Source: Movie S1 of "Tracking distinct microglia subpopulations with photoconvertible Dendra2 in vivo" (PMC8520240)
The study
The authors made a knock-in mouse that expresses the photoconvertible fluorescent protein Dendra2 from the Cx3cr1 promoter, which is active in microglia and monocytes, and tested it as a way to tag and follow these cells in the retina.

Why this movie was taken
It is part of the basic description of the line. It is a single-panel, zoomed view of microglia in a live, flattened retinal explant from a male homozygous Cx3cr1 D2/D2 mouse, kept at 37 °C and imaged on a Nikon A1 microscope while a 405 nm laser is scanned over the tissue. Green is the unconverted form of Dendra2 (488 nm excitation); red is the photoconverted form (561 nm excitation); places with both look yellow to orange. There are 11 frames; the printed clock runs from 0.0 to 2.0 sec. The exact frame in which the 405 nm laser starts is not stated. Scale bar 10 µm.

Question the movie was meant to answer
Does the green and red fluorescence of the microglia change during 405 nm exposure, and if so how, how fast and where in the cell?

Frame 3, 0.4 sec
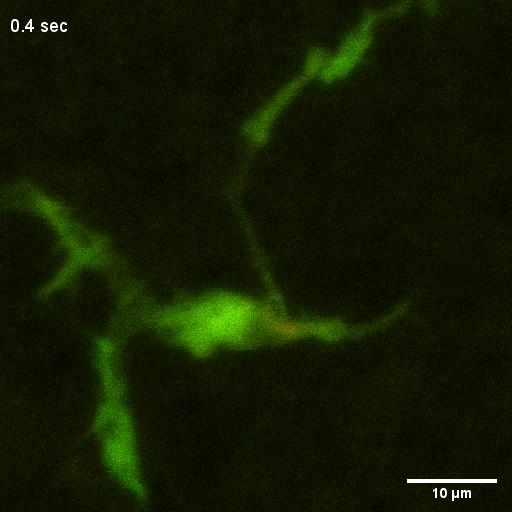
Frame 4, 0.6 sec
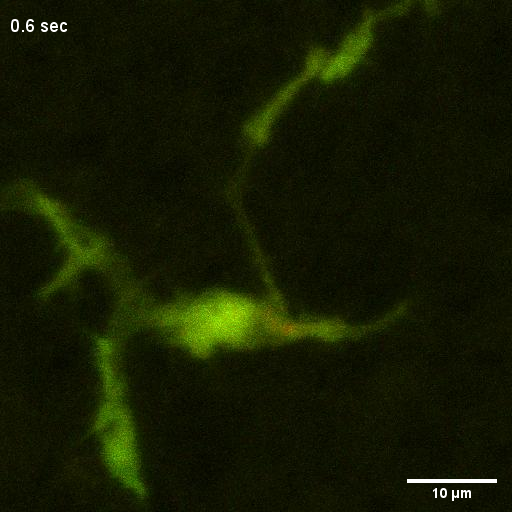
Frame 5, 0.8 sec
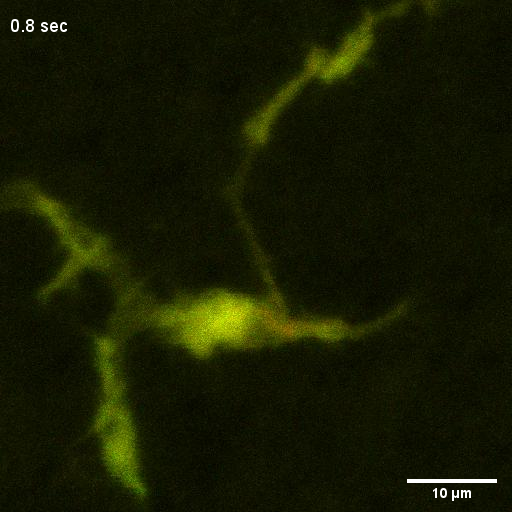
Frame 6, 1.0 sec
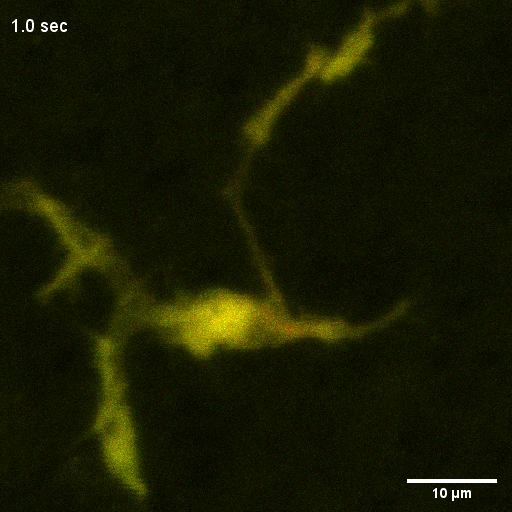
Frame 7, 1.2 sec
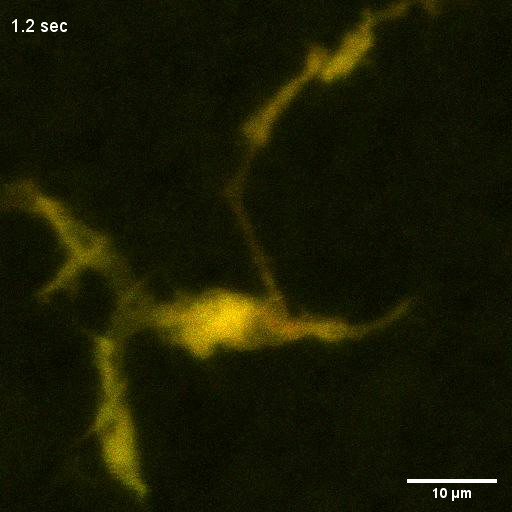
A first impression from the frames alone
Conversion slows to about half its rate while the unconverted pool barely falls: the two curves do not share one simple depletion process. Seen (from my notes): the converted gain per frame drops to about half between 0.6 and 2.0 s, while unconverted signal slips only about 4-10% from its 0.4 s level. Established: if gain slows because convertible molecules run down, each with a constant chance of switching, the remaining convertible pool should also roughly halve. Inference: the notes' explanation, that 405 nm light brightens the unconverted form, is incomplete. A fixed brightening factor would lift the curve at 0.4 s but would not hide a later proportional fall. What remains is that (a) only a small fraction of Dendra2 converts and the slowing comes from bleaching or dark-state entry of the converted form, or from a nonlinear display; (b) unconverted molecules keep being brought back from dark states as fast as others are lost; or (c) a large part of the Dendra2 fluoresces but does not convert easily. For a tagging mouse this bears on how much of the label is really switched.

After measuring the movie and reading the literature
Red tag slows while green barely fades
In one microglial cell under violet light the red form of the tag builds up ever more slowly although about 93% of the green signal remains; the effect is real, but the source paper already plots and remarks on this mismatch and cites earlier reports of it.

Why red slows cannot be tested here: the movie has no violet-off period, no plateau and no power series. What can be tested is whether red and green share one simple depletion process, and in this one cell (1 of 1 movie) they do not.

Dendra2 is green until violet light cuts its backbone beside the chromophore and turns it red. If red slows only because green runs out, green should fall in step. In unclipped parts of the cell, red gain per frame fell to 0.59 of its early value (interval 0.57-0.61) while green kept 92.6% of its frame-3 level; a single pool at the red rate would have kept about 44%. This holds in 34 of 34 tiles, which are parts of the same cell. It is as clear in the dimmest branches. The clipped soma core exaggerates it and should be ignored.

Several measurements limit the claim. Green retention by tile ranges from 0.76 to 1.05, and 4 of 34 tiles gain green. Noise scaling is near-linear for red and for dim green, but not for bright green, so some display compression in bright areas remains possible. An average preference for a straight green decline, which would point to loss of the red form, is not reproduced locally: it wins in 18 of 34 tiles. I therefore do not choose between red loss and a small convertible pool. Either could act alongside 405 nm brightening of green, seen as a 13% step when violet light begins.

The source paper already has the result. Fig. 1E plots a longer recording of one cell: red flattens by about 80 s while green, after a step up, declines slowly to about half. The text says red rises much faster than green falls, cites four earlier reports, and says conversion was never complete. The other figures show cells that keep green after conversion, with no further kinetics. Outside the paper, Dendra2 red peaked at 20 s with residual green in plant roots, red-form bleaching and blinking were measured in fixed cells, and the related mEos4b converts biphasically with 30-50% efficiency.

A small correction is worth keeping: the movie legend says green decreases immediately, whereas the cell average first rises and stays above its starting level to the end, although 12 of 34 tiles dip below it in some later frame. Fig. 1E shows the same initial step. The finding is real, ordinary and already reported; only this movie's kinetic numbers are added.

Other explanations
1. Display compression or clipping: clipping is real in the brightest pixels and green is non-linear at high signal, but dim classes give the same slowing and red noise is near-linear where the signal is low. As main cause 0.05; may add a little in bright areas. 2. Small or slow-converting pool (about 12.5% of frame-3 green would suffice): fits; biphasic conversion and 30-50% apparent efficiency are published for the related mEos4b, though there green decay and red build-up share rate constants. Not excluded by the tile test. 0.4. 3. 405 nm rescue of dark green or direct 405 excitation offsetting green loss: fits the 13% jump and the Fig. 1E step; frames 1-2 show no measurable 488 loss. Likely contributes; sole cause 0.1. 4. Diffusive supply of unconverted protein: no positional trend in red slowing or green retention, but 4 of 34 tiles gained green, so local redistribution or noise is not excluded; 0.04 as main cause. 5. Drift/focus: at most 0.3 px, 0.01. Rivals 2 and 3 are also parts of the broad best explanation, so the numbers are not exclusive.

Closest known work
Nearest: PMC8520240 (source, opened): same protein, cell type and microscope; Fig. 1E and text give the mismatch over 2 min in one cell. Left as new: only the kinetic numbers from this 2 s movie. PMC3630207 (opened, passages): Dendra2-PIN2 in Arabidopsis; red peaks at about 20 s, residual green persists, red then declines, attributed to bleaching or a 'super-red' form; differs in organism and lamp. PMC4051587 (opened, passages): red Dendra2 bleaching and blinking yields and a low 405 conversion yield in fixed cells; mechanism, not this curve. PMC10933604 (opened, passages): mEos4b biphasic conversion and 30-50% efficiency depending on UV power; related protein, NMR. PMC2838829 (opened, passages): Dendra2/mEos2 conversion 30-90%, often incomplete; bleaching not seen as problematic. PMC11520947 (opened, passages): primed Dendra2 conversion; not the same result. Refs 14, 17, 37, 38 not opened.

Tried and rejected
Rejected: clipping or gamma as the whole cause (brightness classes, noise scaling; a gamma of about 1.5-2 would be needed); drift; green bleed-through into red (subtracted); single-pool first-order depletion. Withdrawn on rechecking: that linear green favours red loss over a small exhausted pool (18 of 34 tiles), and that green never falls below its starting level (true of the average only; 12 of 34 tiles dip). Not derivable: the fraction of molecules converted, since channel gains and brightness ratio are unknown. The 2 s movie clock was not reconciled with the tens of seconds in Fig. 1E; higher power density at zoom or frame timing is possible but untested.

